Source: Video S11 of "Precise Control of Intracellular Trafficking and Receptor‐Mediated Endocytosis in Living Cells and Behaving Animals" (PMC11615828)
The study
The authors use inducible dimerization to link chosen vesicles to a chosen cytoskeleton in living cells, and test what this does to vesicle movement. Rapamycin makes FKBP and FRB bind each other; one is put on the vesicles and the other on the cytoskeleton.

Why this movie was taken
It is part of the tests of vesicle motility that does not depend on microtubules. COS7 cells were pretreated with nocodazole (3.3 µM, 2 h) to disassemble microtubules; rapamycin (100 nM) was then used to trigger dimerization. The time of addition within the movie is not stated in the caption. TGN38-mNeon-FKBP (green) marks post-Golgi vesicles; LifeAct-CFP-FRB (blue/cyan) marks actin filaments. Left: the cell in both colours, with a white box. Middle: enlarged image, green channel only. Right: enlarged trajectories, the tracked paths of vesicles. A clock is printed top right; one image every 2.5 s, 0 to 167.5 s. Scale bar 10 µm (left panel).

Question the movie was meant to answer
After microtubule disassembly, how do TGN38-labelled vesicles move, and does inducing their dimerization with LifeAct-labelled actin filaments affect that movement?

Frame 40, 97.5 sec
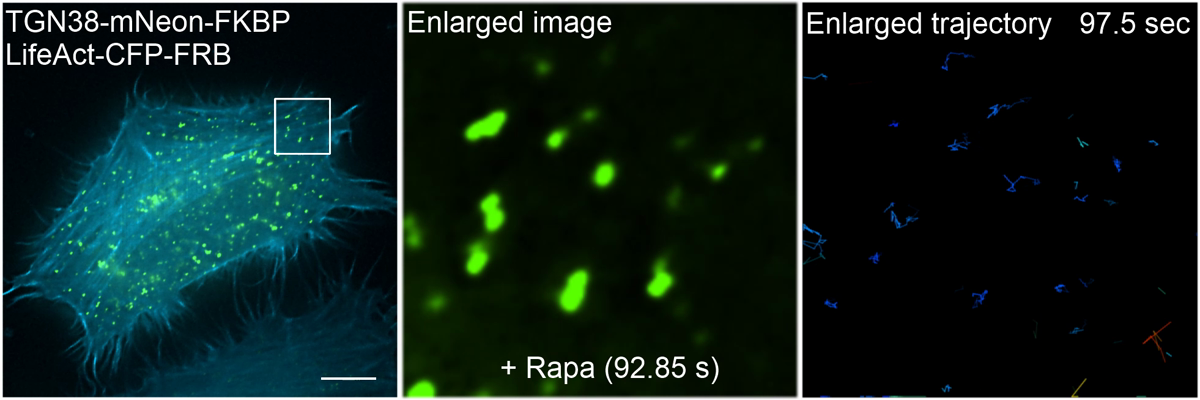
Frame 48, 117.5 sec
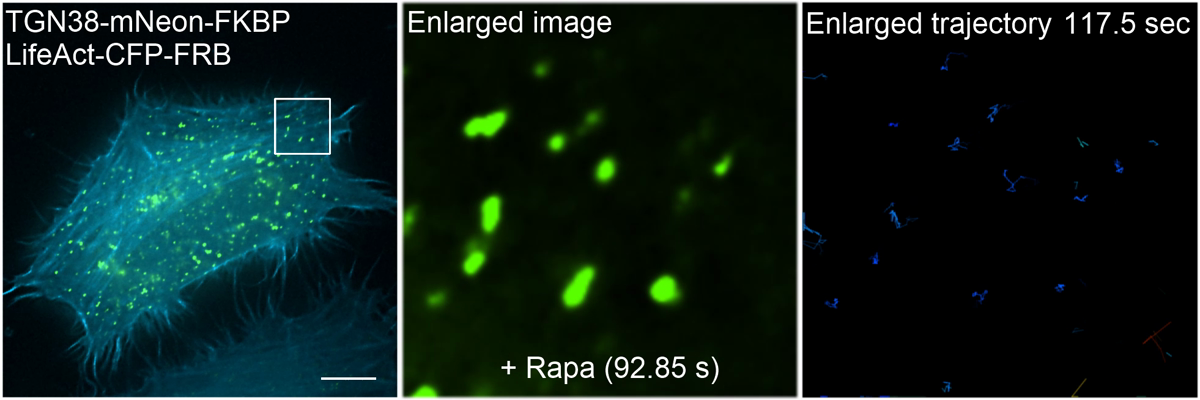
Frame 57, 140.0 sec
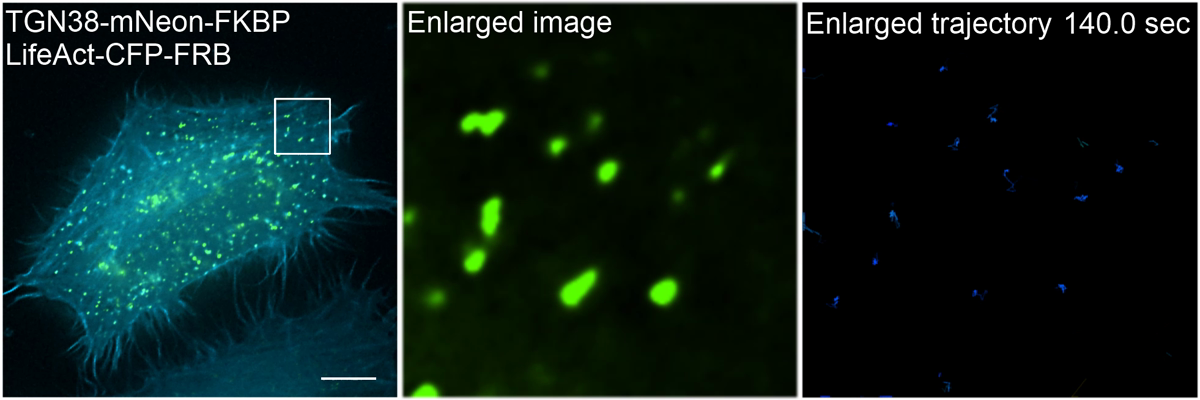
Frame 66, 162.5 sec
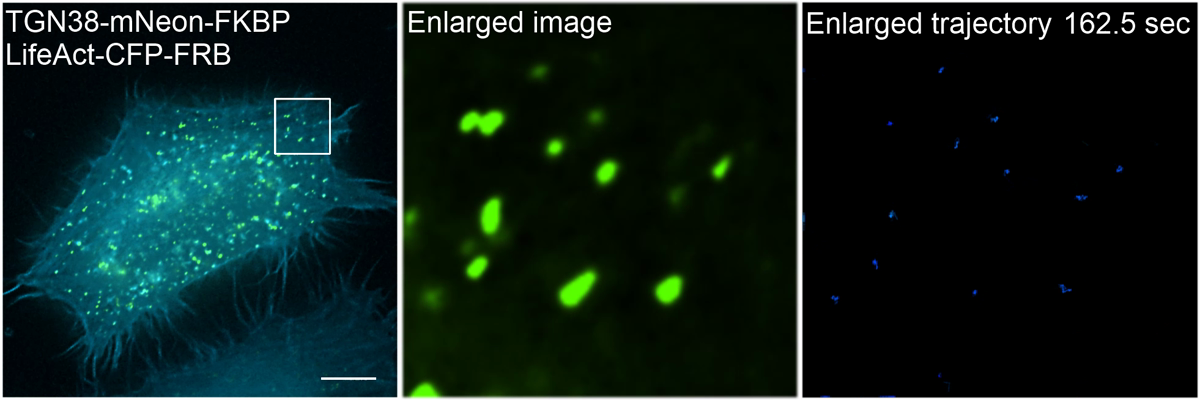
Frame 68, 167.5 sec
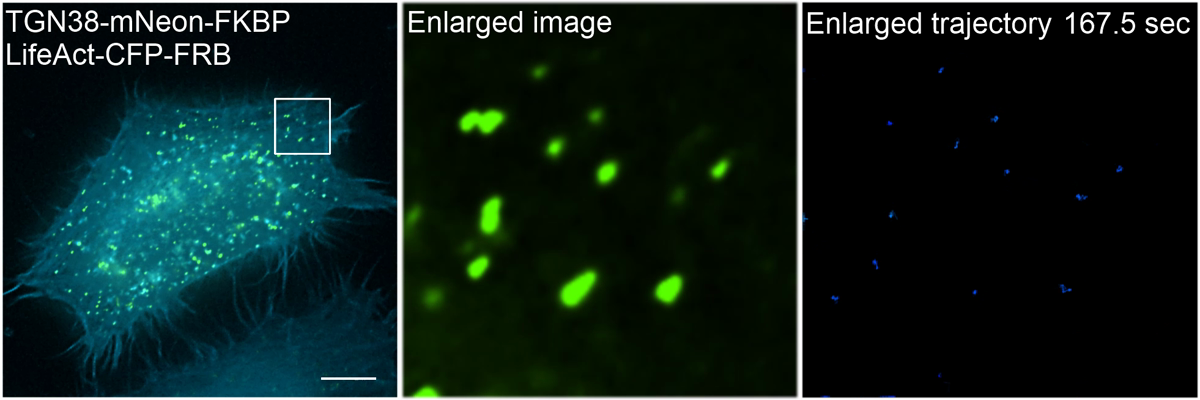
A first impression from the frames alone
Carriers quieten before, and largely regardless of, their visible LifeAct coat. Seen: single-carrier steps shorten within about 10-20 s of rapamycin (92.85 s), and clusters stop rearranging from about 110 s. Only about one carrier in ten clearly shows more LifeAct-CFP-FRB by 117.5 s, and most of the gain comes at about 115-145 s. The central pear-shaped body and the upper pair gain little LifeAct yet are still. The two most strongly coated bodies (outer oval, small inner carrier) are the ones that later shift. Inference: a few undetectable links may be enough to anchor a carrier. Alternatively, each carrier may become a multivalent crosslinker of the fine actin mesh, so the surrounding gel stiffens and holds even poorly linked cargo. A third option is that a dense LifeAct coat marks probe taken off filaments, so it tethers less well. Each option changes how a recruitment signal should be read as a measure of tethering.

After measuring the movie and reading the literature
Vesicles slow before their visible actin-probe coat
In one filmed cell, vesicles that a drug links to actin slowed about ten to twenty seconds before a visible coat of the actin probe built up on them; a few unseen links may be enough to hold them, but this was not tested.

This rests on one cell, and the tests that would decide the mechanism (inert tracer, non-binding LifeAct, nocodazole plus rapamycin without FRB) are not in the paper's movies.

After nocodazole, post-Golgi carriers jiggle locally. Rapamycin at 92.85 s links them to LifeAct-FRB. I tracked the enlarged box and, separately, 203 carriers across the cell, measuring LifeAct-CFP on each against a local ring.

The time order is seen. In the box, median steps fall from roughly 50-100 nm to 34 nm by 112.5 s. Cell-wide, half the slowing comes at about 24 s after rapamycin and half the LifeAct gain at about 36 s; lag 12.7 s, bootstrap 7-26 s. In 40 of 47 selected carriers slowing came before half-coat, though the two times do not correlate (rho -0.02) and the step fit may date some too early. Twelve per cent were clearly coated at 117.5 s. Compression probably delays colour change until frame 51; just after it slowing is 67% complete, coating 36%.

Two parts need trimming. 'Regardless of coat' holds early (rho -0.06), but a weak graded relation appears later (-0.24; -0.28 in bright carriers). The two strongly coated bodies shifted slightly more, but coat does not predict late displacement across the cell.

Controls are partial. Nocodazole alone shows no slowing. Rapamycin without FKBP is steady, then dips late, as do the DMSO rows. In Video 4 carriers stop with hardly any CFP gain; Video 8 shows the same order as here, poorly dated.

I infer few-link anchoring: LifeAct already on a filament can catch a carrier without adding visible CFP. The paper's LifeAct FRET curve is half-maximal at about 10 s, though for other cargo, and its tandem-FRB test led the authors to say one copy suffices on microtubules. Exchanging LifeAct, a micromolar binder, could then fill the remaining sites. Fibre contrast falls to 0.27, but the neighbour also falls, to 0.59, so draining from fibres is only suggestive. Stiffening of the gel is not excluded: carriers without measurable coat also slowed, 51 to 36 nm.

The paper plots the slowing (Fig. S11b), with a mean effect of only about 17% over 19 cells. Left as new is the lag itself, in one cell; searches 26-28 and 32-34 found no report of it. It is a modest caution about reading coat brightness as tethering.

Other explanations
1. Measurement lag alone (chroma compression, ringing, low CFP contrast over actin), about 15%. For: gain jump of 2 of 12.7 units at frame 51; Video 8 rise near the same frame. Against: the lead remains at 125 s and most gain follows that frame.
2. Carrier-crosslinked gel stiffens and holds all cargo, about 15%. For: early slowing unrelated to own coat; carriers with no measurable gain (n=60) still fall 51 to 36 nm. Against: bright uncoated carriers slow less than bright coated ones. Untested: no inert tracer.
3. Coat is probe leaving fibres. For: fibre contrast falls to 0.27 as coat rises. Against: the neighbour also falls, to 0.59, and non-fibre pattern to 0.52, so focus, smoothing, movement or real fibre loss contribute. As the source of the coat about 45%; as a cause of weaker tethering under 10%, since dense coat does not go with more late motion (rho -0.08 all, -0.29 bright). Compatible with the best explanation.
4. Rapamycin, fluid addition or phototoxicity alone, about 10%. For: a late fall in Video 5 without FKBP and in its DMSO rows, and a slight decline before rapamycin here. Against: Video 10 steady; early Video 5 steady. Exact control missing.

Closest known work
Nearest, opened: PMC11615828 (the source): same slowing, FRET kinetics, one FRB copy enough. What is left as new: only the measured lag between slowing and visible LifeAct coat, in one cell. PMC5581344 (opened): rapalog/gibberellin recruitment of myosin-V arrests peroxisomes and Rab3 vesicles; cargo sites saturate quickly; uses motors, no coat-versus-arrest lag in the passages read. PMC7717565 (opened): LifeAct binds F-actin with micromolar affinity and also G-actin, which fits an exchangeable pool; no vesicles. PMC13680970 (abstract only): 'Anchor' constructs on microtubules diminish movement of targeted organelles in plants; no recruitment kinetics. Searches 26-28 and 32-34 returned no paper reporting the lag.

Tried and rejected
Stage jump at frame 36: excluded. Pre-existing decline: too small. Compression as sole cause: lead persists at 125 s. Dense coat means looser carrier: no whole-cell support. Neighbour as clean control for fibre loss: failed, it falls to 0.59. Localisation noise only: MSD fell at lags 1-4, lag-4 rms 104 to 71 to 56 nm. Video 4 and 8 coat timing: not usable for dating. First bootstrap failed on an array index, redone. Not run: inert tracer, link counting, more LifeAct cells (not in the material or no calls left).

